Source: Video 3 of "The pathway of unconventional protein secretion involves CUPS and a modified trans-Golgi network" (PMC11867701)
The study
The authors starve yeast in potassium acetate, which triggers secretion of proteins that lack a signal sequence, and use genetics and live imaging to study CUPS (compartments for unconventional protein secretion), which are marked by the protein Grh1.

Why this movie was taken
It is part of the basic description of Grh1 structures late in starvation. Living Saccharomyces cerevisiae (BY4741 background) expressing Grh1-2xGFP (green, the only marker) were kept in 2% potassium acetate for 3 h, then filmed at room temperature by super-resolution confocal live imaging microscopy (SCLIM). Z-stacks (sections 100 nm apart) were deconvolved and are shown as a single 3D view with X and Y arrows and a white grid. One grid unit is 0.816 µm. Frames are 20 s apart, played at 60× speed; no clock is printed. Cell outlines are not labelled. This is one of several regions shown from the same sample.

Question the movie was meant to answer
How do Grh1-labelled structures behave over time in late starvation, in position, shape, number and relation to one another?

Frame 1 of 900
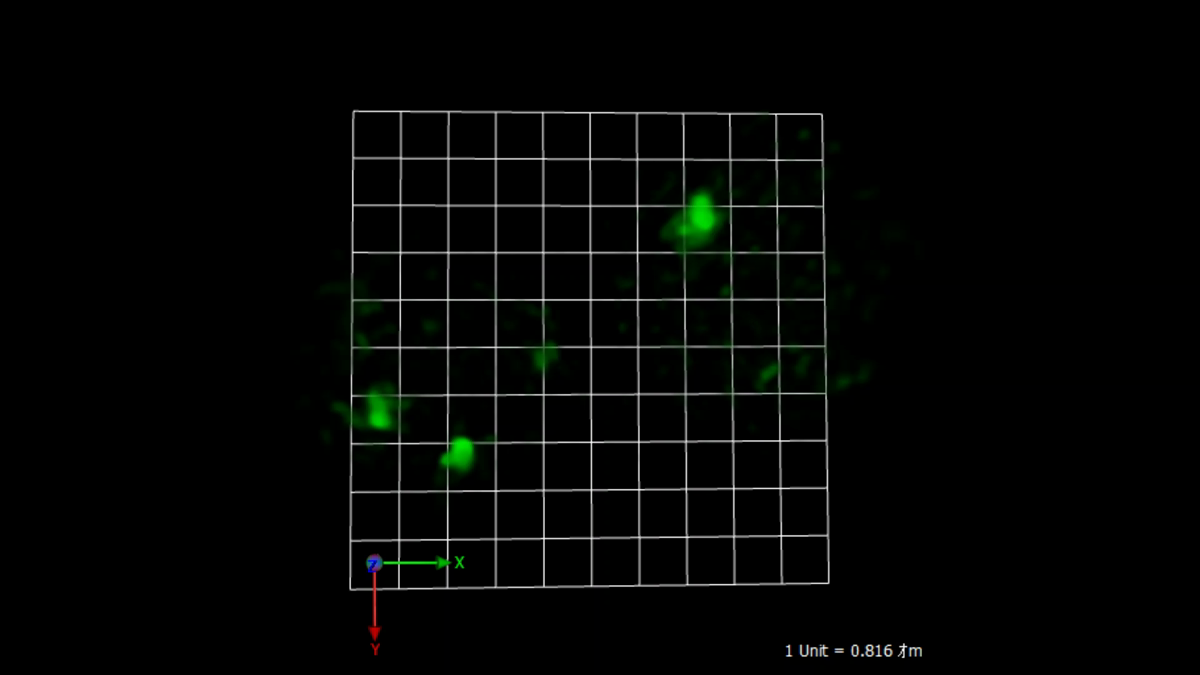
Starved yeast are holding most of their visible Grh1 in a few large bodies, as expected if CUPS have already formed by 3 h in potassium acetate. Grh1 is the yeast GRASP protein, a peripheral membrane protein. In growing cells it sits on early Golgi membranes and near ER exit sites, in several small puncta. Earlier work showed that starvation gathers it into about one to three large CUPS per cell, made of tubules and vesicles [PMC4868542]. Grh1 and CUPS are implicated in exporting proteins without a signal sequence, such as Acb1 and SOD1, which cannot enter the ER-Golgi route.

Three strong Grh1 bodies, roughly 0.5 to 1 µm across, and a weaker fourth are visible. They are lobed rather than round: one carries a side bud and another has arm-like extensions, which fits a cluster of tubules and vesicles. Dim specks fill two roughly round fields, each about the width of a yeast cell, and are almost absent outside them, so they probably mark the cytoplasm of two neighbouring cells. Two strong bodies and the weak one share one cell; the third strong body is solitary in the other.

The movie will test whether these bodies are fixed depots or dynamic membranes that move, reshape, split, fuse or exchange Grh1. GFP reports Grh1 only, so cargo and secretion stay unseen.

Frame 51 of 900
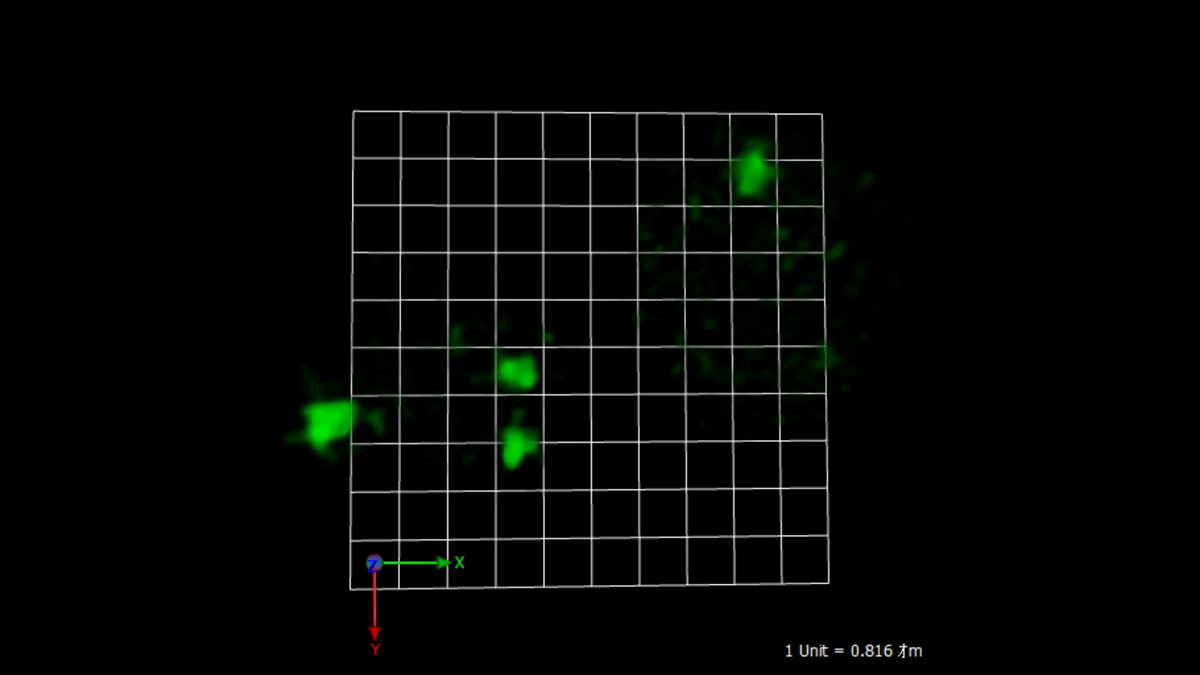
The CUPS are behaving as mobile, deformable membranes rather than fixed depots. In the cell with several CUPS, the bodies rearrange between successive views: several separate Grh1 structures come close together, and a faint Grh1-positive arch briefly links a large body to a smaller neighbour. The smaller one is then no longer separate, while the large body looks bigger and brighter, which fits coalescence. Overlap along the viewing axis or an unresolved move could look the same. By the end, one large body with short arms lies apart from two compact bodies, so the CUPS here have not collapsed into one. All of them stay within one round field of dim specks, which strengthens the case for a shared cell, though identities are uncertain at 20 s sampling.

The solitary CUPS in the neighbouring cell reshapes nearly in place, then shifts about 1 µm late in the interval. The dim specks stay spread over much the same area, suggesting movement within the cell, perhaps by cytoplasmic stirring or cytoskeletal pulling. Changing brightness probably reflects Grh1 redistribution or depth, rather than new synthesis.

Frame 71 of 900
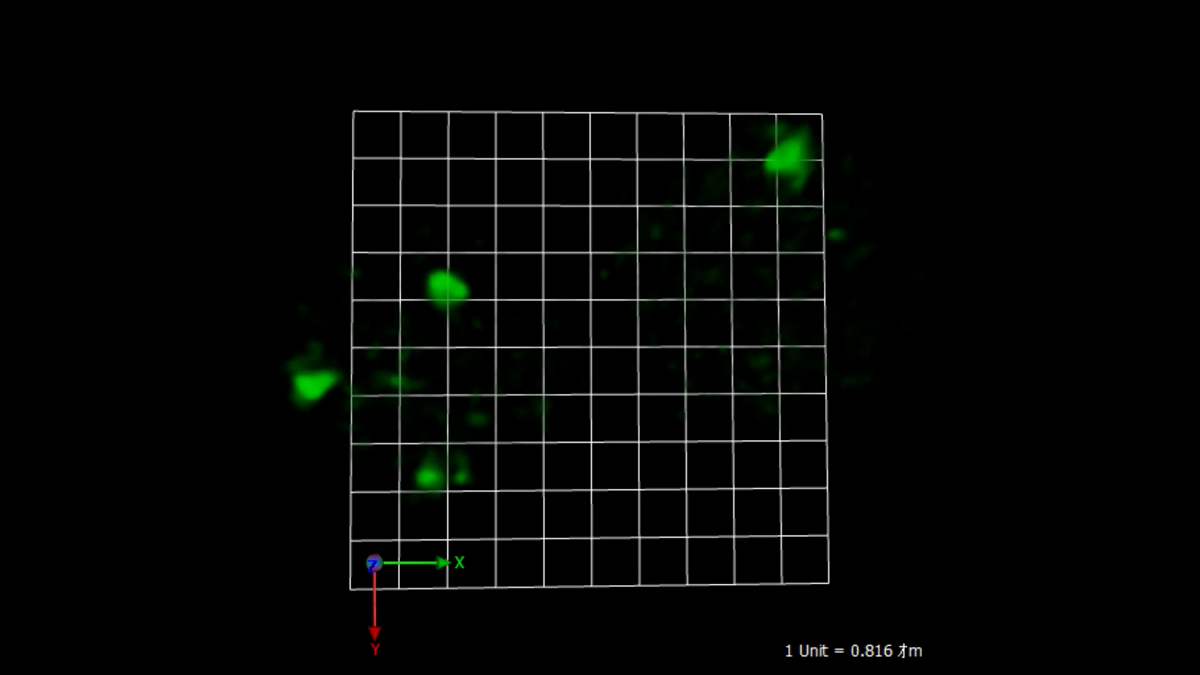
The CUPS on the left are spreading apart, and the lower of the two compact bodies may be dividing. They go from about 1.3 to 3.3 µm apart. The upper one travels most in the first part of the interval, about 1.2 µm, then rounds up. The lower one barely moves at first, then reappears about 1.7 µm away as a dimmer body with a small Grh1 satellite 0.6 µm from it. Fission, or release of a vesicle or tubule cluster, would explain the pair, but so would the arrival of another small structure, because the jump itself was not resolved.

The large CUPS has lost its arms and looks smaller. Grh1 membrane may have retracted or detached, or it may have turned in depth.

The three CUPS move different distances in different directions, so drift of the whole cell cannot explain it. Their spread still fits inside one yeast cell. The solitary CUPS rounds up, then fans out again as it shifts about 0.6 µm, so compact and extended forms look interchangeable.

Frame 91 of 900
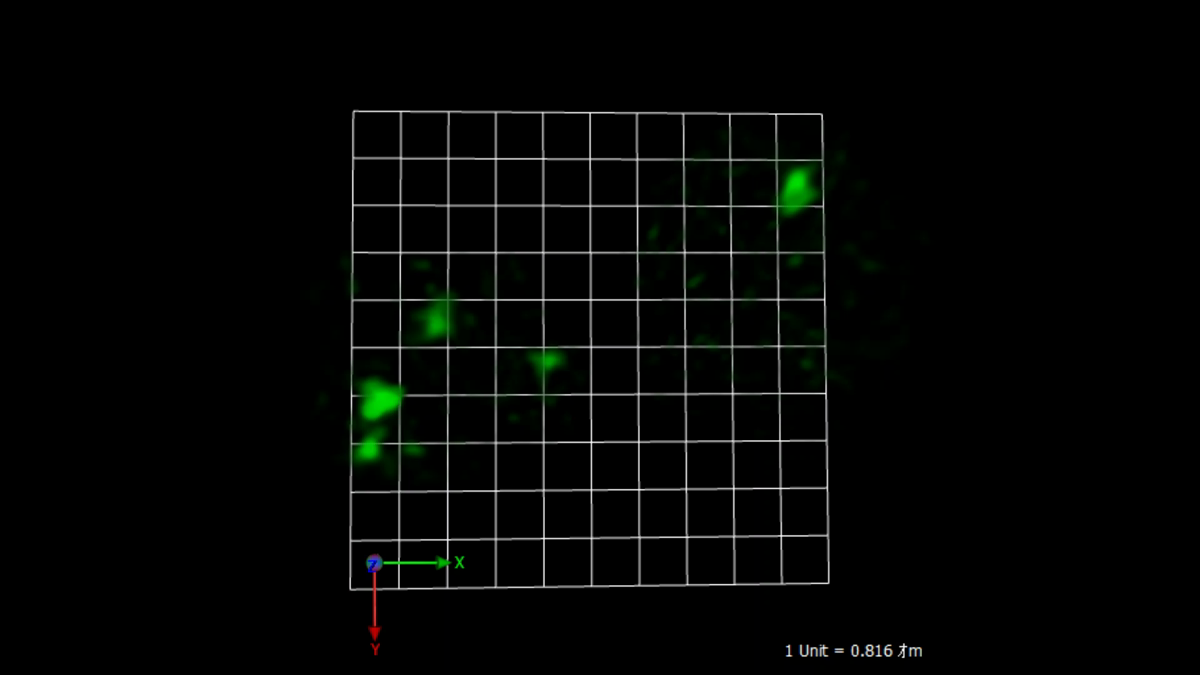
The CUPS continue to exchange positions and probably membrane, and the cell with several CUPS ends with four main bodies. The lower pair first becomes a thin, curved chain of Grh1 lobes about 1 µm long, which fits linked tubules and vesicles. This weakens my earlier idea of completed fission: the two parts may have stayed connected or rejoined.

The large CUPS swells into a round body with a side bud, then shifts inward by about 1 µm and becomes smaller and lobed, with a second Grh1 body about 0.8 µm away. Shedding of part of the CUPS would explain this, but the chain, or a fragment of it, could instead have moved there. The source of a dim body now seen at the edge facing the neighbouring cell is equally uncertain.

The upper CUPS contracts, moves about 0.9 µm, then returns most of the way as a dimmer, looser structure, through Grh1 loss or a change in depth. The solitary CUPS moves about 1.5 µm, then partly back. These reversals suggest undirected wandering within a confined space rather than steady transport.

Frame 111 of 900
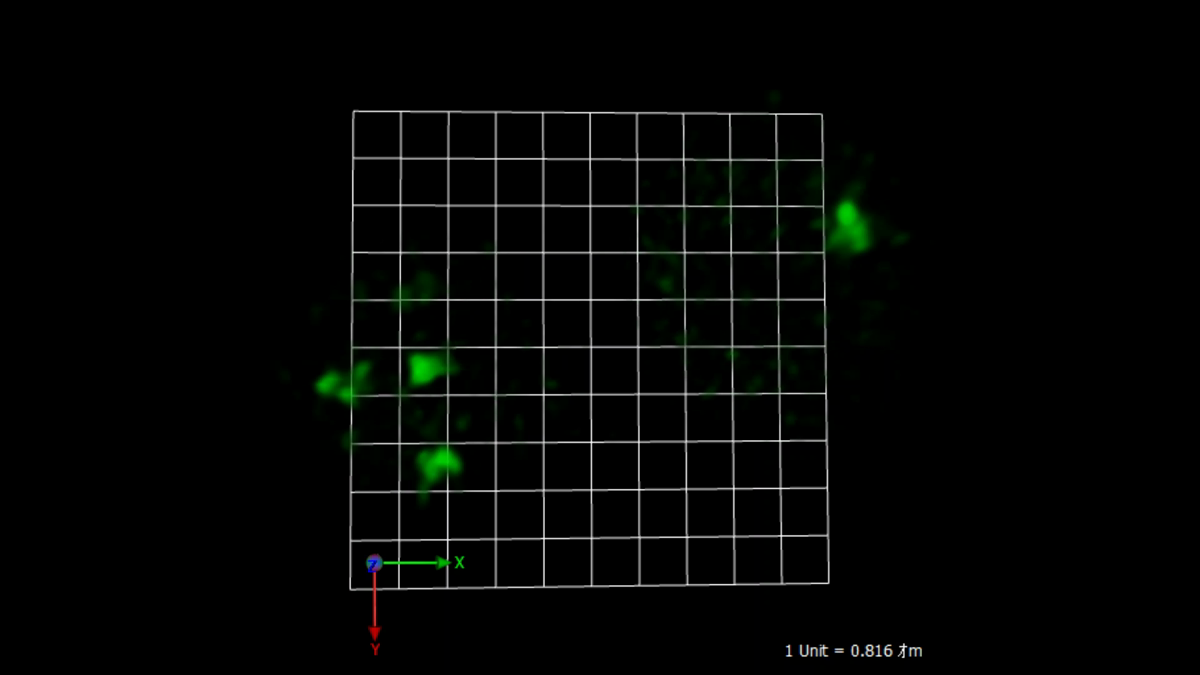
The CUPS keep rearranging without gathering into one, and the upper one seems to be losing its Grh1. It dims at each step and ends as two faint patches. Its membranes may have dispersed or given Grh1 to neighbours, though a shift in depth could also dim it.

The large CUPS has probably moved inward by about 1.2 µm, spreading into a ragged, many-lobed body and then compacting almost in place. A body at the cell edge away from the neighbour, perhaps the earlier lower one, changes from a wedge into three joined lobes, again fitting linked tubules and vesicles. The once dim body at the neighbour-facing edge appears to swing about 1.3 µm and then 1.5 µm, following the periphery of its cell, and ends brighter and hook-shaped. That persistence suggests a lasting CUPS rather than a passing fragment, but jumps this large leave identities uncertain.

The solitary CUPS stretches into a rod about 1.2 µm long, then folds back into a lobed cluster about 1.2 µm away. Its membranes evidently deform as a cohesive unit, perhaps pulled by the cytoskeleton or squeezed past other organelles.

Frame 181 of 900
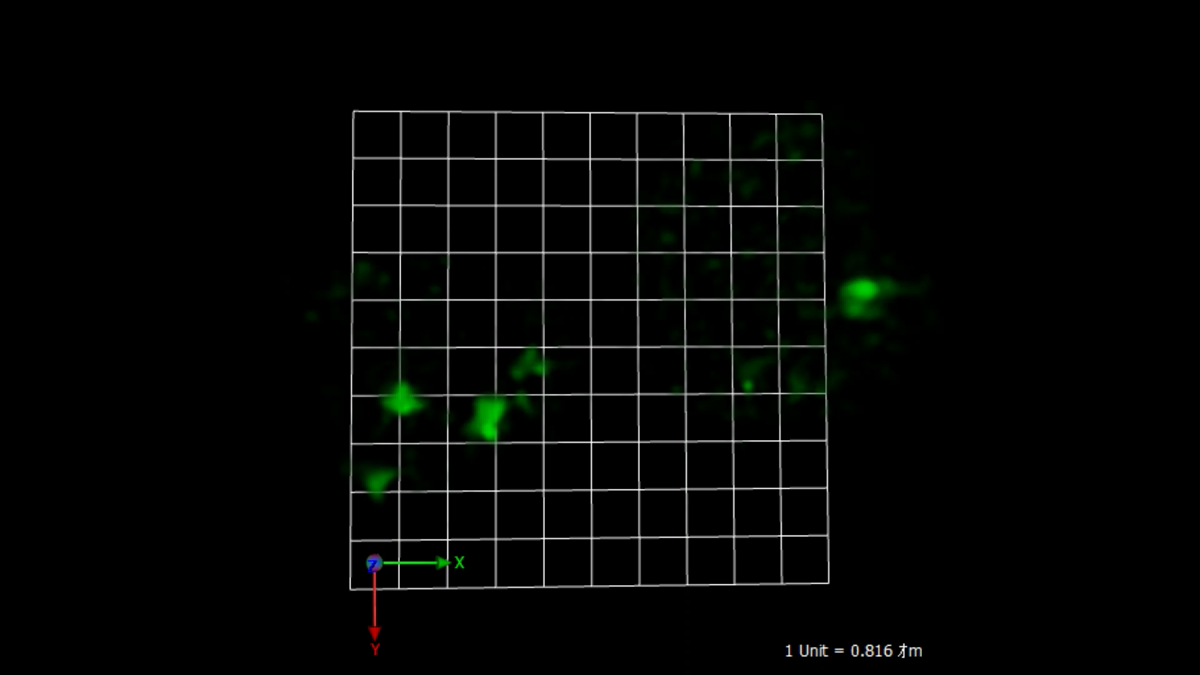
The CUPS turn out to be more mobile than I described. The solitary one grows brighter and lobed, crosses its cell by about 2.6 µm, then returns 3.6 µm in the next step. It then stays near its starting edge, changing from a rod to an arch to two stacked lobes, and dims several-fold before partly recovering. If it is the same body, it moved at about 0.13 and then 0.18 µm/s, too far for simple reshaping in place. A body moving this fast could also shift while one stack is collected, so some stretched shapes may be partly smear. The specks do not shift with it, so the whole cell probably did not move. Motor-driven pulling or displacement by a moving vacuole are guesses.

In the cell with several CUPS, Grh1 scatters into about five small bodies, gathers into one compact body plus two small ones, scatters again into about six, then returns to four. Reversible splitting and merging would explain this, though depth could hide some bodies.

Two bodies briefly appear as rings under 1 µm wide, suggesting Grh1 membranes curving around a Grh1-poor centre. Earlier electron microscopy showed CUPS enclosed by a membrane saccule, but these averaged about 200 nm [PMC4868542], so GFP rings this large cannot be assigned to that stage.

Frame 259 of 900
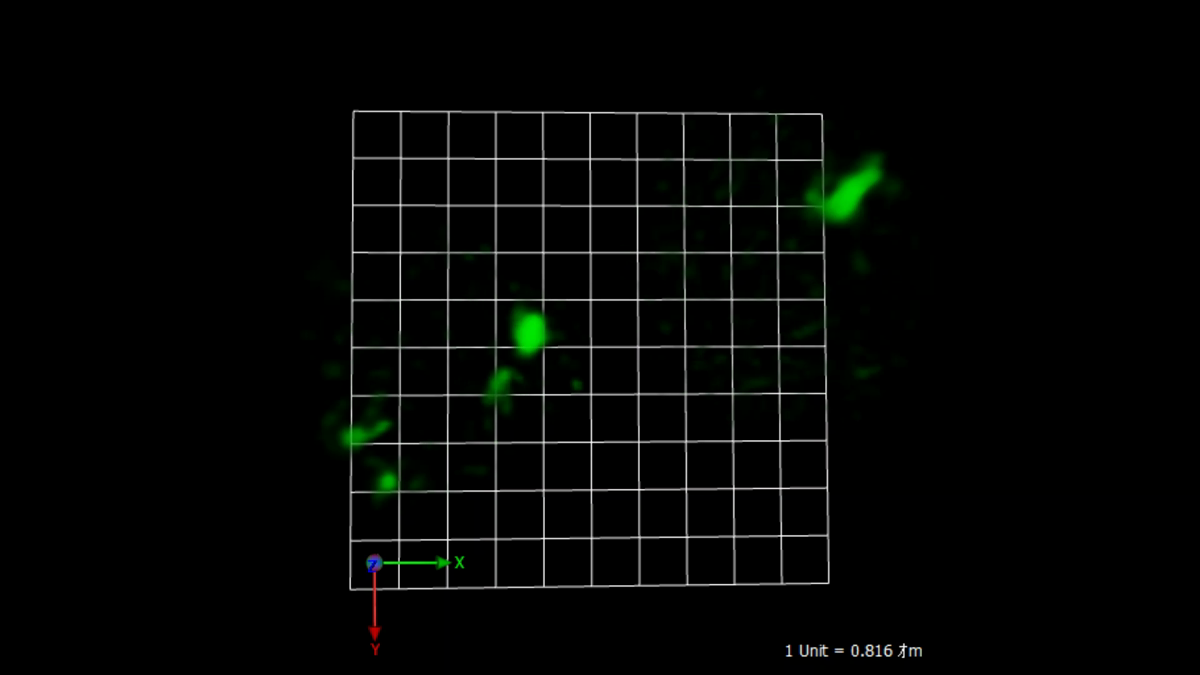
The CUPS that share a cell complete another cycle of gathering and dispersal, showing that joining does not commit them to one stable compartment. Most of their Grh1 gathers from three groups into one lobed body about 1.5 µm long. It then separates into a compact CUPS and a looser one nearer the cell edge, which hold their arrangement briefly with only small shifts. Reversible tethering of membrane clusters explains this more simply than repeated fusion and fission, but GFP cannot distinguish them.

The compact CUPS next extends a tail toward a smaller body. It is then replaced by two bodies about 1.4 µm apart on the side facing the neighbouring cell. One brightens almost in place as the other becomes a dimmer, elongated body closer to it, so Grh1 may have passed between them, although a change in depth would look similar. Two small bodies remain near the opposite edge.

The solitary CUPS remains cohesive while stretching and makes three successive moves of 2 to 3 µm, from the cell edge to the middle of the speck field and back. It lingers for one step, crosses toward the middle again and ends as a rod about 1.4 µm long. It is therefore not held to one margin of its cell, although in projection it could be passing above or below a large vacuole.

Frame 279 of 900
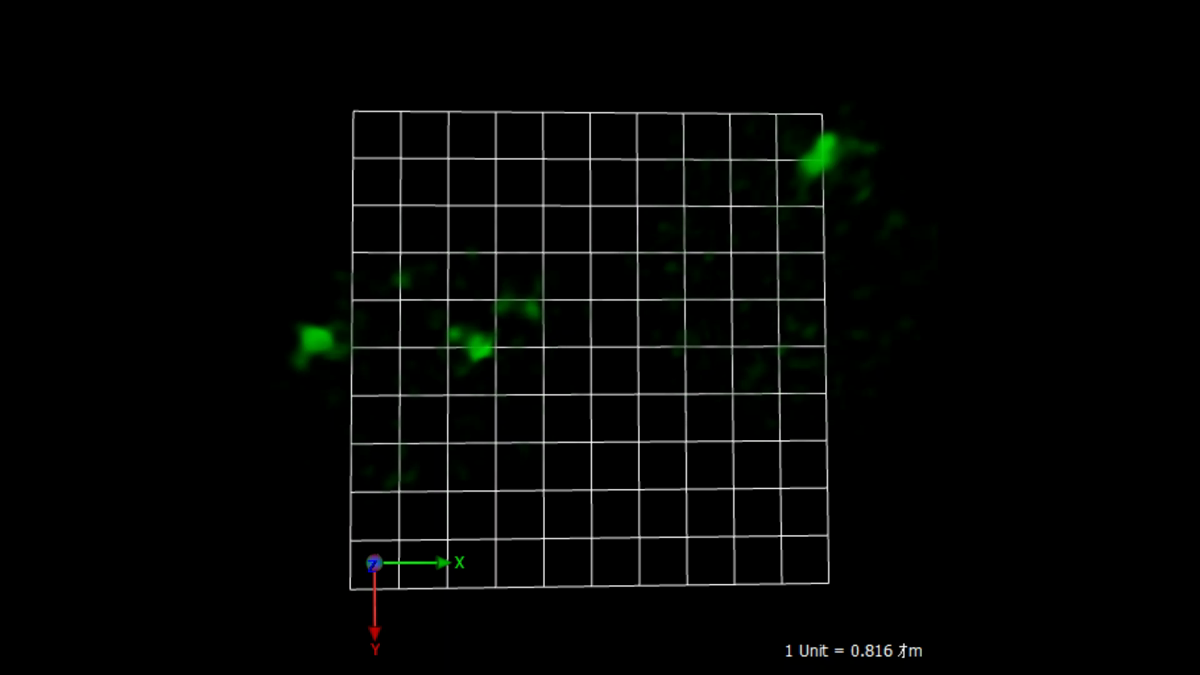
The CUPS that share a cell probably redistribute their Grh1 between neighbours again. The bright inner CUPS, on the side facing the neighbouring cell, is replaced at nearly the same spot by a dim, ring-like body, while the triangular body beside it is now the bright one. Grh1 membrane may have passed between them, although the two could have swapped places or depths. Both then stay about 1 µm apart; the ring opens into faint patches and the brighter body becomes two-lobed and weaker, which suggests loosening clusters.

The two outer bodies, at the opposite edge, first shift outward together by 0.6 to 0.7 µm, as if tethered or carried by the same cytoplasmic flow. One brighter, compact body with a short tail then lies over 1 µm farther along the cell edge, probably through their coalescence, though one may have left view.

The solitary CUPS travels about 1.6 µm, appearing small and forked, then about 2.4 µm back past its start, regaining much of its signal. This quick recovery favours a change in depth or compaction over lasting Grh1 loss.

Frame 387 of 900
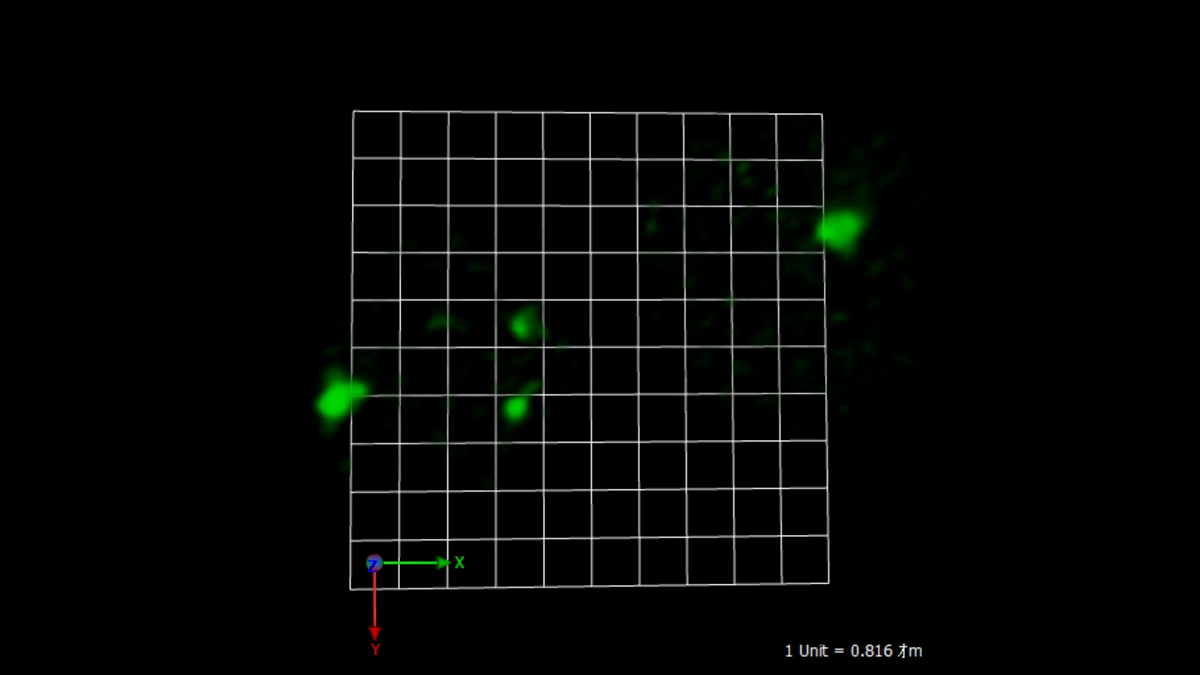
The CUPS keep switching between compact bodies and loose clusters, and their brightness recovers each time, so dimming here is not lasting Grh1 loss. In the cell with several CUPS, most Grh1 first concentrates in one large outer body while the inner ones, facing the neighbouring cell, fade to a chain of dim lobes. A bright two-lobed inner body then appears as the outer one dims. Grh1 next spreads over several bodies, and the outer material loosens into faint patches before a bright outer CUPS re-forms and persists for over a minute as it moves along the cell edge. Two inner bodies about 1.4 µm apart are seen with it at the end. Reversible clustering of tubules and vesicles explains this best, although movement in depth could account for some of the alternation.

The solitary CUPS loosens, recompacts and lingers along one edge of its cell for over a minute, then opens about 1.9 µm closer to the middle. It goes back to the edge, next lies, compact, nearly 3 µm away, then about 2 µm back, where it stays for a step. It thus uses both the periphery and the interior of its cell, and still shows no lasting split.

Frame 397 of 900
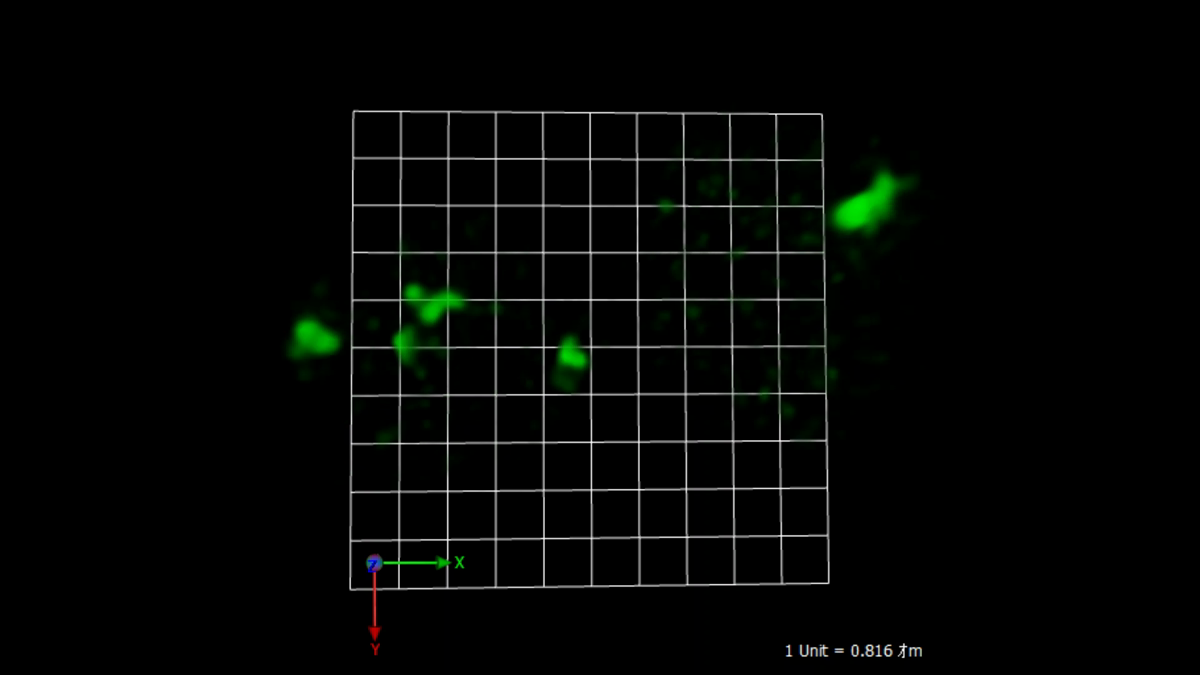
The CUPS that share a cell redistribute their Grh1 within a single 20 s sampling step, too fast for new synthesis and GFP maturation to explain. Where only a faint patch lay, a branched Grh1 cluster about 1 µm long now sits with a small round lobe at its side and a separate looser body about 0.8 µm away. The outer CUPS meanwhile shifts about 1.1 µm along the cell edge and becomes dimmer and broader, so it may have supplied some of this membrane. Clusters rising from another depth would look much the same.

The two inner bodies are replaced by one with a bright cap and a dim base, about 1 µm closer to the edge facing the neighbouring cell. They may have joined, or one may have moved into the branched cluster.

The solitary CUPS stretches from a compact body into a tapered rod about 1.4 µm long, shifting only about 0.6 µm outward. It stays cohesive and bright, as if pulled from one end or squeezed, though no force is visible.

